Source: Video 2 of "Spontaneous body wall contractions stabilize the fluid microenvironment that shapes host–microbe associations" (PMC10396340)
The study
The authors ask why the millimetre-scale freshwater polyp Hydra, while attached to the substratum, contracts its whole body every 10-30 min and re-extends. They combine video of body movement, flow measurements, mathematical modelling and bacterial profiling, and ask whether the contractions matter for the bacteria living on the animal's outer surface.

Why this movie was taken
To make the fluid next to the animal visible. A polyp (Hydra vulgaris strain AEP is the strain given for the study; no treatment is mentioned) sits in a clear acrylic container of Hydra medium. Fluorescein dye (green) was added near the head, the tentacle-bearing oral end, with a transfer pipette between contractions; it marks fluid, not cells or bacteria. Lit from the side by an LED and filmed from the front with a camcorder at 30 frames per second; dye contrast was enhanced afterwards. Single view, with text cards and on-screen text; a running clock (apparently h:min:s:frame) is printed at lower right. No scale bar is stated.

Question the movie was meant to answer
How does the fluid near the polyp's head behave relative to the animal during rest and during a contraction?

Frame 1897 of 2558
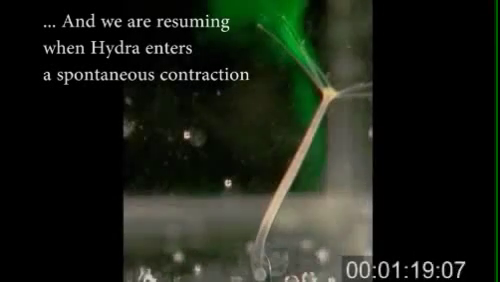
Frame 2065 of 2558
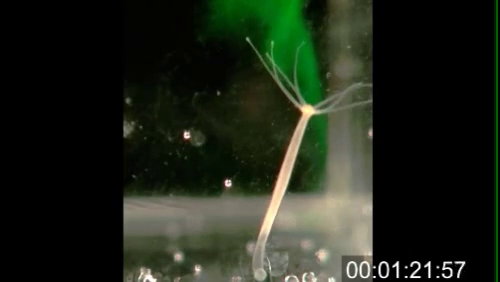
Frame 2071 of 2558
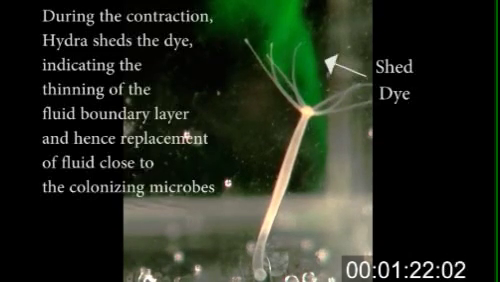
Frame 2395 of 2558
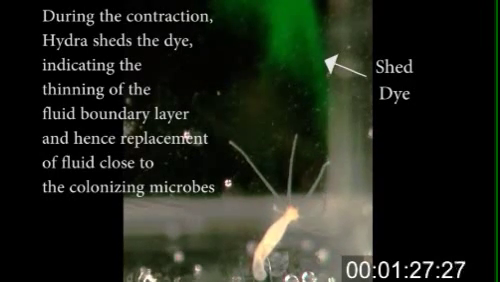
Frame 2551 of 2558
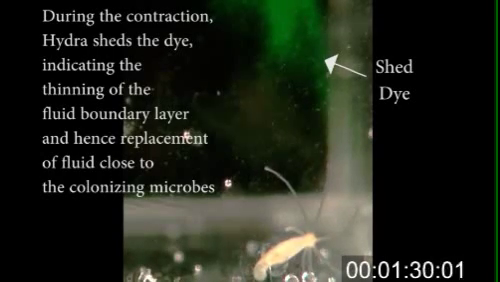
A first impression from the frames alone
The dye edges coincide with the pale background, so the head may end where fluorescein cannot be seen. Before and early in the contraction, the curtain of dyed water beside the column stops at the top of the pale horizontal band and at the left edge of the pale vertical corner. A real fluid edge has no reason to match the backdrop. After the fast pull the head lies in front of that band, so the lack of dye around the mouth in the last frames is weak evidence for undyed water. The stronger evidence comes earlier (about frames 2119-2338), when the gap opens over dark background. This qualifies my earlier statement that the head ended in largely undyed medium.

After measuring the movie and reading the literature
Bright background hides dye beside the Hydra
In this one movie, dyed water seems to stop where the tank background turns pale, yet background subtraction finds green signal beyond that line; the cause of the false edge is not settled, and the polyp's loss of dye from its head still shows over the dark background.

A Hydra polyp sits before a dark backdrop with a pale corner on the right and a pale band near the floor. Green dye marks water near its head. The first reader noticed that the dyed curtain ends where the background turns pale, and asked whether dye can be seen there at all. Everything below rests on one movie, one animal and one contraction; none of the paper's four other movies contains dye.

The coincidence is real. The curtain's lower edge lies at rows 191-194 in 16 of 16 sampled frames while the dye fades about fourfold; the backdrop step is at row 193. The right-hand edge matches less strictly and moves freely near the top.

Green signal exists past the line. In the band it is 0.035 (linearised units) under the curtain, against at most 0.006 in ten control patches. In the corner it appears late, where the eye sees almost none.

Why the edge forms is inferred. Gamma-encoded video shrinks added light over bright backgrounds. Its predicted size, 4-12 grey levels, is near the observed 5-9, and a linear display's 13-38 is not. But two results count against this as the whole story. The signal nearly vanishes just below the line, rows 194-206, before returning. And the strong time correlation (0.98) is mostly shared fading: it drops to 0.22 once a curved trend is removed, and control patches reach 0.68. A reflection, or a colour edit made in Premiere, may contribute. Raw footage would decide.

Does it undermine the claim that the animal sheds its dyed water? Mostly not. With the head still over dark background, dye up-left of it is gone by frame 2171 and up-right by 2351; the head enters the band only at about 2361-2371. In the final frames none of five patches above the head shows a positive signal, but two are negative and rows 194-206 are nearly blind. This excludes dye at full curtain strength, not fainter dye. So the first reader's advice holds: trust the dark-background frames most. The statement that dye cannot be seen over the pale area is too strong, since subtraction recovers some.

The paper shows this movie in Figure 2D as one representative recording, with contrast enhanced in Premiere, and does not mention the effect. Its bead-based flow measurements (Figure 2E-H, supplement 5) stand apart. That gamma distorts luminescence readings is known (PMC12648430). This is a caution about one movie, not new biology.

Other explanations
1. The band patch is a reflection or refracted view of dye in the wall/floor junction, and the direct curtain is cut off optically at row 193: about 20%. For: the dip at rows 194-206, and the patch filling only the pale band, rows 206-235. Against: its centroid moves 30 px while the curtain's moves under 10. No mirror geometry could be measured.
2. A selective colour edit in Premiere leaves pale pixels alone: about 10%; it could act together with gamma. Methods confirm contrast enhancement only.
3. The LED beam ends at that row: about 7%. Against: green returns below.
4. A true fluid edge that matches the backdrop by chance: about 3%. Against: 16 of 16 frames pinned while the dye fades.
5. Dye remains around the head at the end but is hidden: about 10% at curtain strength; faint dye or a film of a few pixels is not excluded.

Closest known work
PMC12648430 (opened, passages) is the nearest: camera RGB values do not scale linearly with concentration because of gamma correction, and video should be linearised first. Same: mechanism and remedy. Differs: no animal, no uneven backdrop. Left as new: only that the caution applies to this one Hydra movie. PMC10396340 (opened): same movie, effect not noted. PMC7322130 (abstract opening only): background subtraction errors in CCD calcium imaging, loosely related. Nawroth 2010 and Nawroth and Dabiri 2014, the cited dye methods, were not found and not read.

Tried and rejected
The 0.98 correlation as proof that curtain and patch are one body of dye: withdrawn, it is mostly shared fading. Gamma as the complete explanation: withdrawn because of the dip at rows 194-206. Late frames as corner background gave a false negative strip, because dye had drifted there; replaced by pre-dye frames. The first head tracker jumped to the background at 2321 and from 2471; replaced. Dye below the line for the earlier streak was not resolved: 2.0 and 2.6 against 1.1-2.2 in earlier frames.

